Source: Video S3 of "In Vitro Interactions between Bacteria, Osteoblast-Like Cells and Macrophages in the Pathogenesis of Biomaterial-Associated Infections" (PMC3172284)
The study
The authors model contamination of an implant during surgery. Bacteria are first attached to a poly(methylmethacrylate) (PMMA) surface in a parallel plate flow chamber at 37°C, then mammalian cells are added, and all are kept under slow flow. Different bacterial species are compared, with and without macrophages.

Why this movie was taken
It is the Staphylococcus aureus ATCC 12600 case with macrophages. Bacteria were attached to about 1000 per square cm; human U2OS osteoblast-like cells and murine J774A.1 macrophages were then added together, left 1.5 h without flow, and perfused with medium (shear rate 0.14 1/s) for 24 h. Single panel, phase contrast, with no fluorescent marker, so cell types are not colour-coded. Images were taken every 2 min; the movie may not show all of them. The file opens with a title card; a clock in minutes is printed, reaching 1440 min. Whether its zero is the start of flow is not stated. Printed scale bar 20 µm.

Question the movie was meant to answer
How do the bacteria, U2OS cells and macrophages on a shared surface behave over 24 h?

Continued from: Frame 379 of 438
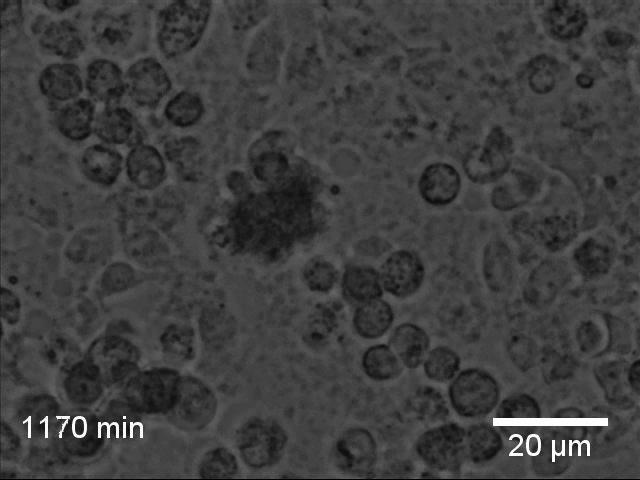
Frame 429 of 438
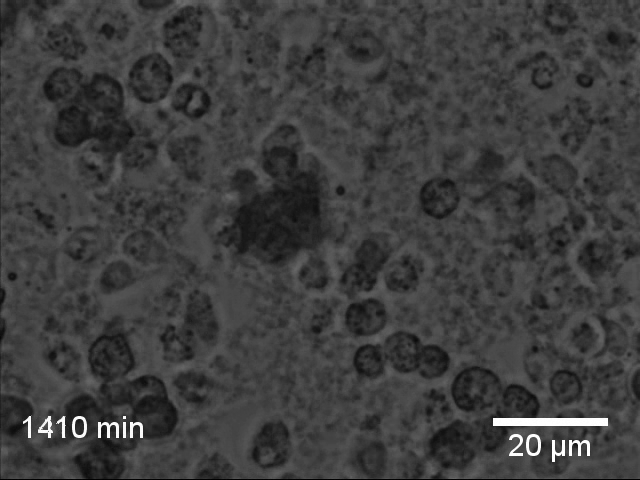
The mammalian layer is now probably breaking down. The views labelled 1200 and 1230 repeat the 1170 image, and 1290 repeats 1260, so they show no quiet period and the pace can be judged only from the views between. By 1260 another round cell in the central chain has become a speckled body with no smooth rim, joining those already speckled at 1170. At lower left, the swollen pale cell is still outlined at 1260 but only a granular patch by 1320. That supports membrane failure for this cell, by toxin damage or secondary necrosis. The thin sheets also lose outlines as fine granules gather on the surface. Granules have been accumulating gradually for many hours and rise by only about a quarter between 1170 and 1410 min; they could be cell debris or *S. aureus*, and a focus change may contribute to their contrast.

Motility stays low, typically about half a micrometre per half hour from 1320, but not every cell is still: the lower-left group rearranges, a round cell separates from it, and the upper-left cluster tightens.

The suspected *S. aureus* mass looks smoother and slightly darker and stays about 16 µm across. That does not exclude bacteria: in the companion movie without macrophages, the free edge of an unmistakable colony advanced by less than 3 µm between 960 and 1260 min. Compacted debris, confined or upward-growing bacteria, or shedding into the flow all remain possible.

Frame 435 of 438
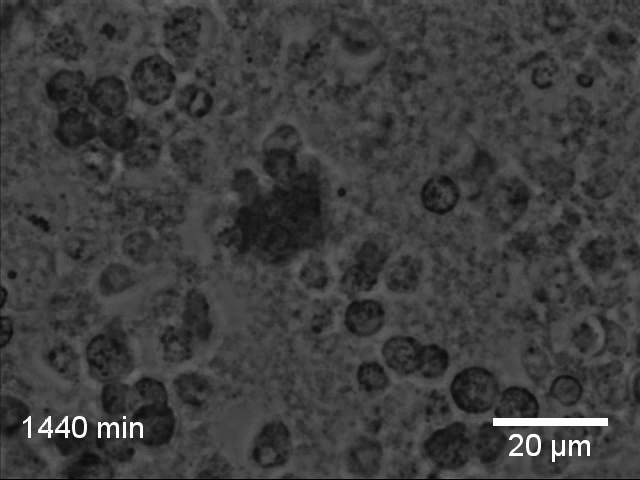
The mammalian layer ends 24 h with some cells still rearranging while others fail. In the central chain, the smallest round cell moves about 3 µm off its two neighbours, and the upper-left cluster loosens into four rounder cells, so weak adhesions are still being remade, probably among macrophages, although flow or passive rounding could contribute. Right of centre, a tapered cell loses its process and becomes a granular disc while its pale neighbour fades. The angular cell at lower left also rounds up, and its rim weakens and its contents coarsen. Loss of cortical tension or early membrane failure would explain these changes.

The suspected *S. aureus* mass keeps its size, and the dot beside it is still single, which makes debris or a non-dividing coccus likely for that dot. At far left, dark specks now look like a compact clump about 4 µm long, possibly bacteria or debris. This field therefore shows neither clear bacterial takeover nor proven clearance, and the cause of the cell damage remains open.

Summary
*S. aureus*, U2OS cells and macrophages share one PMMA surface. Mammalian cells hold it through adhesion and spreading, macrophages can remove bacteria by engulfing them, and bacteria can counter with growth and toxins. In the first hours most mammalian cells stayed round while a few flattened. One dot, probably a coccus, became a clump that doubled about every 65–70 min up to 210 min, then vanished by 270 min as a neighbouring cell extended over it. Between about 300 and 720 min, likely U2OS cells thinned into broad sheets while smaller cells, probably macrophages, kept moving and regrouping. At lower left, two sheets sharpened their outlines by 870 min; one had earlier thinned to bare granules, so it was living. A dark mass left of centre, built up from about 780 min, was about 14–15 µm across at 960 min and later gained only 1–2 µm while darkening. From about 990 min the round cells slowed, from roughly 2 µm to about 1 µm or less per half hour. By 1170 min several were speckled; later some faded and sheets lost their outlines, while fine granules, gathering since about 510 min, became denser. At 1440 min many round bodies remained, but their viability is unknown.

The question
The movie answers partly. It shows mammalian cells attaching, spreading and regrouping for much of the day (540 min, frame 250; 870 min, frame 324), then slowing (1020 min, frame 349) and apparently deteriorating (1170–1440 min, frames 379, 429 and 435). It does not show who won. Possible uptake of one growing clump (210–270 min, frames 181 and 198) was never seen directly, and killing cannot be judged. The dark mass (960 min, frame 336) and late granules could be bacteria or debris, so later bacterial growth is neither proven nor excluded. In the companion movie without macrophages, one *S. aureus* dot grew into an unmistakable colony more than 20 µm across by 960 min, and some U2OS cells were rounded and blebbing by 1440–1500 min. The absence of so clear a colony here would fit macrophages restraining early growth, but it is one field against one field. Cell identities remain inferred from shape and behaviour, and without a bacteria-free control the damage cannot be assigned to *S. aureus*. Timing has gaps, because the views labelled 1050, 1140, 1200, 1230 and 1290 min repeat earlier images.

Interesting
First, the dark mass arises where a pale cell had flattened beneath gathered cells, then nearly stops widening. It could be *S. aureus* escaping a dying host, or compacted debris. The stalled edge does not decide, since the undoubted colony in the companion movie also slowed sharply after about 960 min. Its persistence is certain; its nature is not. Fluorescent bacteria, a membrane-impermeant death dye and confocal stacks would distinguish these.

Second, sheets so thin they resemble lysed ghosts can later regain sharp edges. One cell can be followed from round (480 min) through disc and granules (630 min) to a spindle (870 min), so I am confident it lived, and faintness alone may overcount death. Labelled actin with a viability dye, ideally in labelled U2OS cells, would test this.

Third, round cells slow down hours before many of them become speckled and fade across the field (from about 990, then 1170–1440 min), away from any proven colony. Diffusible toxin could do this, but so could unresolved bacteria, nutrient depletion, crowding or macrophage products; I am moderately sure of the damage and unsure of its cause. Toxin-deficient mutants, sterile-filtered supernatant and bacteria-free co-cultures under the same flow would separate these.

